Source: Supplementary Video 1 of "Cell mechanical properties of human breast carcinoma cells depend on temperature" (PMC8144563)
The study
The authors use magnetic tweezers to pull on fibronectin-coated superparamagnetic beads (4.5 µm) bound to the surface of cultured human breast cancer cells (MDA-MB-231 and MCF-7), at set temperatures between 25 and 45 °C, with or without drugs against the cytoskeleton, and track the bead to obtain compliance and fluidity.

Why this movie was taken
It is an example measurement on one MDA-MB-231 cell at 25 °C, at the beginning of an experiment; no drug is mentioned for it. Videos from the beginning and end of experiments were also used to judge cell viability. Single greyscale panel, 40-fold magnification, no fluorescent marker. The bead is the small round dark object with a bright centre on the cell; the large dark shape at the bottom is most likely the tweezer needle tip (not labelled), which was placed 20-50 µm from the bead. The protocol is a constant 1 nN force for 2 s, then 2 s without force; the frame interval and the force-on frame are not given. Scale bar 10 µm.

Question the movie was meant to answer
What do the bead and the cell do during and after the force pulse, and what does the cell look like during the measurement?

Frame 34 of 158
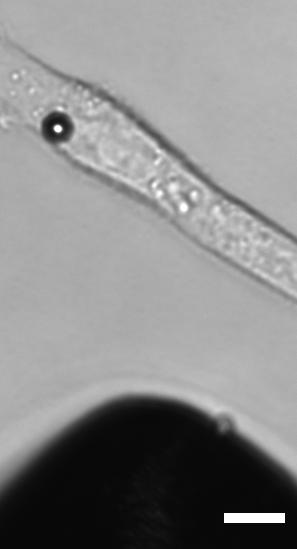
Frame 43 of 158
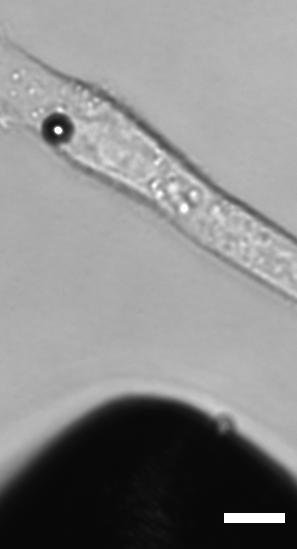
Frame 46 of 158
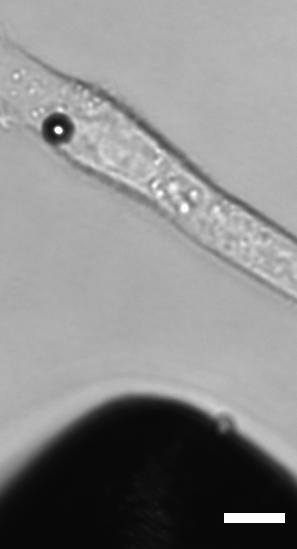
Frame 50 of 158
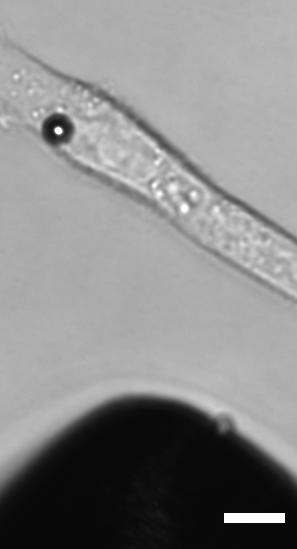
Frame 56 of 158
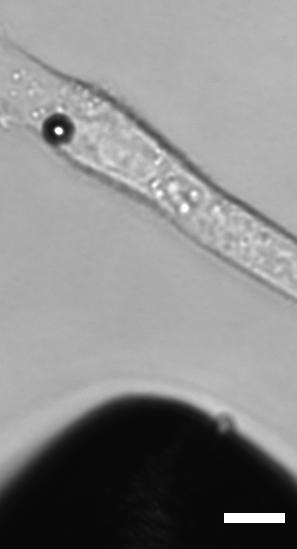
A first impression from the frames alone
Bead path curves, and the component along the cell seems to recover less than the component across it. Seen: by eye on the close-ups, the first displacement (frames 33-36) is almost entirely across the cell toward the needle. A smaller component along the cell, toward the nucleus, builds up only later (about 0.2 µm by frames 67-78). After release, well over half of the main component returns, but only roughly a third of the smaller one. The residual vector is therefore rotated toward the cell's long axis. Estimate: at peak the total displacement points roughly at the needle apex, so the early motion deviates from the likely force line. Inference: this polarised cell may be mechanically anisotropic, with a fast elastic response across the actin bundles and slower, less reversible slip along them. Rolling or a lever-like attachment could give the same path. A compliance value along one axis would hide this. The sideways shifts are only 1-3 close-up pixels, so confidence is low to moderate.

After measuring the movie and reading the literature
Pulled bead slowly veers along an elongated cell
In 2 of 6 cells measured, both long, thin cancer cells, a magnetic bead pulled for about two seconds set off toward the magnet and then slowly veered toward the cell's long axis; in the main movie the sideways shift also recovered less after release, but whether that repeats could not be settled.

A magnetic bead pulled on an adherent cell is usually described by one distance over time. I asked whether its direction changes too.

What could not be tested comes first. Nobody turned the needle around one cell, imaged actin, or placed beads away from the edge, so the cause is open. The claim about recovery holds in one cell only.

In the main movie the observation is real. Three trackers show the bead leaving almost straight toward the needle (6.7° from vertical) while a sideways shift of 0.21 µm builds slowly. The two components differ in exponent (0.32 and 0.65) and recovery (0.65 and 0.35), with bootstrap intervals excluding equality. A simulated straight path is tracked as straight, and reference subtraction changes little.

The first reader's axes need correcting. The cell lies 53-63° from vertical, so sideways in the image is not along the cell. In the cell's frame the first step has comparable parts along and across. The contrast remains: exponents 0.39 and 0.25, recovery 0.57 and 0.73, stable for axes of 43-60°.

Counting the main movie, a clear bend appears in 2 of 6 movies. Video 7's cell leans the other way with the needle straight below; its bead bends the other way, toward its own axis, and this survives all four references in image axes. Its cell-frame exponents are unreliable at the structure-tensor angle. Video 5 drifts to the expected side, but the lag appears with only 2 of 4 references. Video 2, an MCF-7 cell, is straight; Videos 3 and 4 have too little sideways motion. Poorer sideways recovery is undecided in Videos 5 and 7, because its sign changes with the reference.

The likeliest reading is that the response at the bead depends on direction, creeping faster in proportion along the cell. In the main movie linear theory then predicts part of the recovery gap (0.74 and 0.85; about two thirds), so extra slip is not required, nor excluded; Video 7 does not follow that theory. Guidance by the nearby edge predicts the same signs and is the main rival. Bead tilt may add to it. Uncertainty of 17° in force direction decides which axis looks softer.

The source paper's five figures, Fig S1 and the text I read give scalar quantities only and do not fit relaxation. The nearest paper opened, PMC7524734, already shows bead response depending on the long axis, but stiffer along it and without a path within one pull. Incomplete recovery is also known. What is left as new is the bend within one pull, in two cells.

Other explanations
1) Guidance or pivoting at the cell edge, which runs parallel to the axis. About 27%. For: the main-movie bead sits at the margin; it predicts the same signs. Against: nothing measured; not separable here.
2) Bead roll, tilt or off-centre attachment. About 16%. For: dark-disc and bright-core x differ by about 0.3 px at peak and partly rejoin. Against: does not predict the mirror sign in Video 7, though 2 matching signs out of 2 is weak; core and dark area barely change.
3) Uncertain force direction. About 7%. If force points at the apex, early motion is about 11° off it; if vertical, late motion is about 21° off. This changes which axis looks softer. It cannot itself produce the bend, because a 0.7 µm shift at about 46 µm turns the force line by under 1° (inference from a check positions).
4) Drift or whole-cell motion. About 4%. Main: nucleus peak 0.39 px y, 0.10 px x; upper margin ends -0.44 px x, opposite to the residual. In Videos 5 and 7 cell patches move several tenths of a pixel, enough to alter the recovery comparison, not the Video 7 bend.
5) Tracking artefact, about 1%: three trackers and a synthetic control.

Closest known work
PMC7524734 (opened; Wei et al. 2020), nearest: RGD-coated ferromagnetic bead on elongated CHO cells, displacement smaller along the long axis than across it, explained by stress-fibre anisotropy. Same: bead response depends on direction relative to the long axis. Differs: oscillatory twisting in set directions; no creep exponent per direction or curved path. Its stiffer-along result is not reproduced here: in the main movie peak displacement is larger along the axis, and the comparison depends on the assumed force direction.
PMC8061695 (opened; review): describes Bonakdar et al. 2016, incomplete recovery after magnetic-bead deformation, scalar power law with a plastic term. Same: incomplete recovery. Differs: no direction.
PMC7417586 (opened at search words only): magnetic tweezer for cells; no passage on bead direction returned.
PMC10695988 (not opened): tension sensor, mechanical anisotropy of actin.
Left as new: a bend within one pull, i.e. different exponents by direction, in 2 cells. Recalled leads not found or tested: Hu et al. (3D magnetic twisting), del Alamo et al. (anisotropic endothelial rheology; title search a check did not return it).

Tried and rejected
First tracking script returned nothing, rewritten. Vesicle patches near the bead were contaminated. Floating debris in Video 5 moves several pixels, rejected as reference. Video 3 lateral fit is meaningless (0.14 px signal, 0.11 px noise); Video 4's 0.24 px unrecovered sideways shift is too close to drift. My first draft said poorer recovery was absent in Videos 5 and 7; the reference test showed it is undecided. My first draft also said linear superposition gives the whole recovery difference; in the cell frame it gives about two thirds. Cell-frame fits for Video 7 at -17 and -21° are unstable and not used. Videos 6 and 8 not opened (limit of five).

